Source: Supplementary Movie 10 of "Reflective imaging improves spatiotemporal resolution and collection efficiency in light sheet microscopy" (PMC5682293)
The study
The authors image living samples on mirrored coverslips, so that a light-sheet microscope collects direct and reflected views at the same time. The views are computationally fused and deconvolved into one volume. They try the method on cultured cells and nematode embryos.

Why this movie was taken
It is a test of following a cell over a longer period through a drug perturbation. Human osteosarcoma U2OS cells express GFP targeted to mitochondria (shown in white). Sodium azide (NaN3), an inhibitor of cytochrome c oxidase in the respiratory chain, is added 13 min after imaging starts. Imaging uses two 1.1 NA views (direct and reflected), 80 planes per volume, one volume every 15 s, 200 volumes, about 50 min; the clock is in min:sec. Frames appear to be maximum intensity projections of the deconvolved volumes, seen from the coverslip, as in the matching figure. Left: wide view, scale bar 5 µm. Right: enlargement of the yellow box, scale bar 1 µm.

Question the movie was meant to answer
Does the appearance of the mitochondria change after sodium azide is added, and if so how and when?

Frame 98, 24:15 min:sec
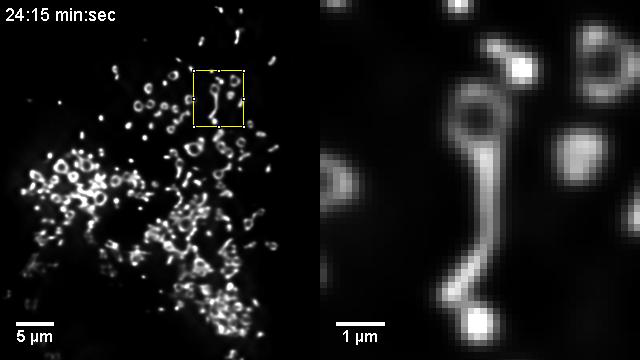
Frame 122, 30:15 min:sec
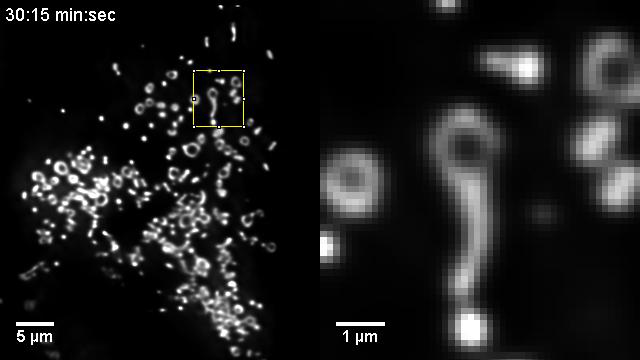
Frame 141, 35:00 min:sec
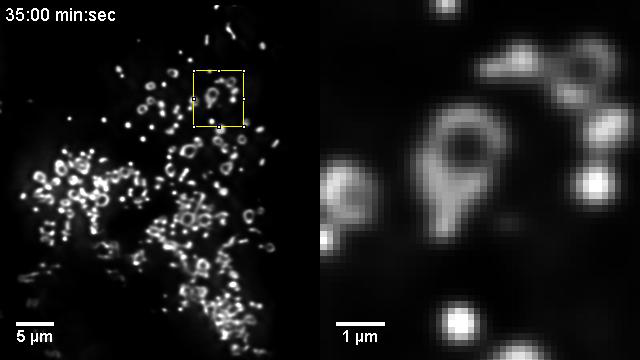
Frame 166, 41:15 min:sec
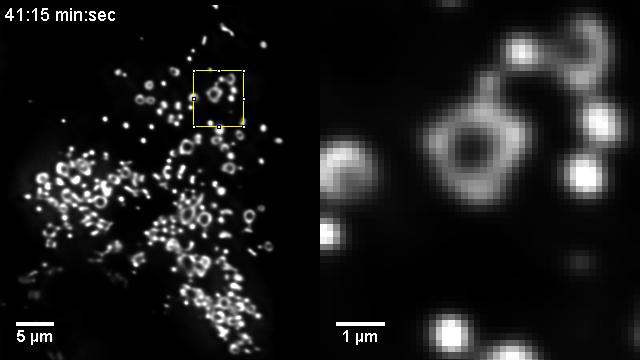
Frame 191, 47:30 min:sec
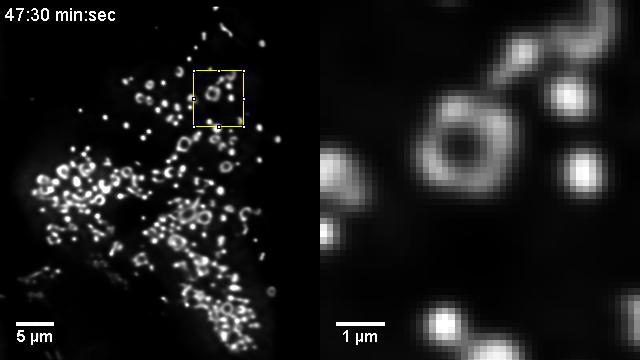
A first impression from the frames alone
A lollipop-shaped mitochondrion stays stable for many minutes, then collapses after losing contact with a bead. Seen: a ring with a shaft persists from about 17:00. After a gap opens at the foot, the shaft shortens rapidly around 34:00 into a teardrop, becomes a larger ring by 36:45, and sheds no visible fragment. Inference: the bead contact, or another anchor, held the elongated form as a metastable state, and stored membrane tension drove collapse when it released. Motors need not pull the shaft in. The order could be reversed, with retraction breaking the contact. Shortening uncoupled tubules are known from earlier work; the apparent tether-gated delay is the unusual part.

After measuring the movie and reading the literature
Poisoned mitochondrion shortens into a ring
After azide, one lollipop-shaped mitochondrion shortened in spurts and then quickly became a ring with no visible loss of material; loss of contact with a nearby bright bead does not by itself explain this, because one of two deep gaps between them was not followed by collapse.

First, what could not be tested: the volumes are not available, nothing but mitochondria is labelled, and no contact was cut. Everything below is from projections, and the central claim rests on one organelle.

The first reader saw a lollipop-shaped mitochondrion wait for many minutes and collapse after losing touch with a bright bead. The collapse is real. Over frames 135-148 the shaft runs into the head and leaves a larger ring. Projected area is kept and summed brightness drifts down only about 5%, so no visible piece is shed and simple tilting is unlikely.

The long stable wait is not real. The organelle measured about 4.0 um at frames 84-90, 3.64 at 114 and 2.83 at 126, all before the final gap. It shortened at 0.27 um/min over frames 113-126, nearly paused over 126-135, then shortened at 0.48 um/min. The near-pause speaks for a brief metastable stage and against purely smooth shortening.

The bead as trigger is not supported. Of two deep gaps, one was followed by collapse. At frames 86-89 the bead was clearly detached, by 0.66-0.69 um, in both inset and wide view. The tip crept back slightly, but no collapse followed and the bead returned at frame 91. This came earlier in the drug response, so it does not exclude a later sensitivity. In the final gap the bead stayed still and the tip withdrew; gap and shortening are one movement, and asking which came first has no answer here.

Three other mitochondria give a mixed count. One of three shortened gradually with no bead at its tip, judged by eye. Two of three rounded soon after breaking from a ring or branch they were joined to. Release of a membrane connection may therefore matter elsewhere.

One detail remains. Over frames 113-126 the foot was almost still and the ring moved to it; after 135 the ring was still and the foot moved. An unseen anchor that slips would do this, but so would changed drag on the ring. I give it about 15%.

The source paper shows this very organelle in Fig. 5c, with arrows, as 'circularization'. Miyazono and colleagues described tubes gradually shortening as the ring expands after CCCP (PMC5762872). Shortening and rounding after respiratory block, with the bead as bystander, is the best reading (about 70%); bead tethering about 7%. Its physical cause is untested. No other movie can test it. The next step is the 3D volumes with a cytoskeleton or ER label.

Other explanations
1. Bead contact tethers the foot and its loss triggers collapse, about 7%. For: gap visible at frames 131-135, fast withdrawal from 136, near-pause before. Against: a gap at 86-89 at least as clear without collapse (1 of 2); 30% shortening with the bead apposed; the late gap is made by the tip withdrawing. Not excluded: the organelle may have become sensitive to detachment only later. 
2. Foot held by something unlabelled (microtubule, actin, ER) and released near frames 131-135, about 18%. For: over frames 113-126 the ring moves to the foot (0.19 +- 0.01 um/min) while the tip is nearly still (-0.04 +- 0.02); over 135-142 the ring is still (-0.02 +- 0.01) and the tip moves (-0.57 +- 0.05); near-pause at 126-135. Against: 1 organelle, no label; changed drag or adhesion of the ring would look the same. 
3. Tilt or focus change in projection, about 2%. Against: area kept, peak brightness not raised, final larger ring. Needs volumes to exclude fully. 
4. Motor pulling or fission at the foot, about 3%. Against: nothing is seen to separate during collapse. The break from the lower piece at frames 82-86 could be fission, but gave no collapse.

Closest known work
PMC5762872 (passages opened), Miyazono 2018, nearest: after CCCP, tubular mitochondria shorten along the long axis without fission or fusion; 'long mitochondria tended to maintain their tubular shapes and gradually shortened as the ring region expanded like a balloon', attributed to loss of structural support. Same: tube shortening into an enlarging ring, including isolated mitochondria. Differs: uncoupler rather than azide; done in minutes; no tether, pause or change of moving end in the passages read. Most of their 'rings' were indented spheroids, which may apply here. 
PMC5682293 (source paper, opened): shows the same organelle. 
PMC10998583 (abstract only): tensile force drives tail fission of mitochondria; not rounding after release. 
PMC7478960 (abstract only): KIF5B-driven mitochondrial tubulation; not azide or rounding. 
Left as new: only the pause and the switch of the moving end, in 1 organelle.

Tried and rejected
Integrated intensity at frames 92-101 rejected: watershed gave shaft to the bead. Length slope for frames 104-113 rejected: path outliers. Automatic wide-view length tracks of the other mitochondria merged or jumped and were not used; the wide-view track of the main object followed only part of it. My earlier statement that peak brightness was unchanged was wrong: it falls. The large image change at frame 53 is the azide addition and blur, outside the interval. Crowded regions gave no isolated lollipops. The dumbbell near the right edge has a ring at both ends and does not test a foot bead.

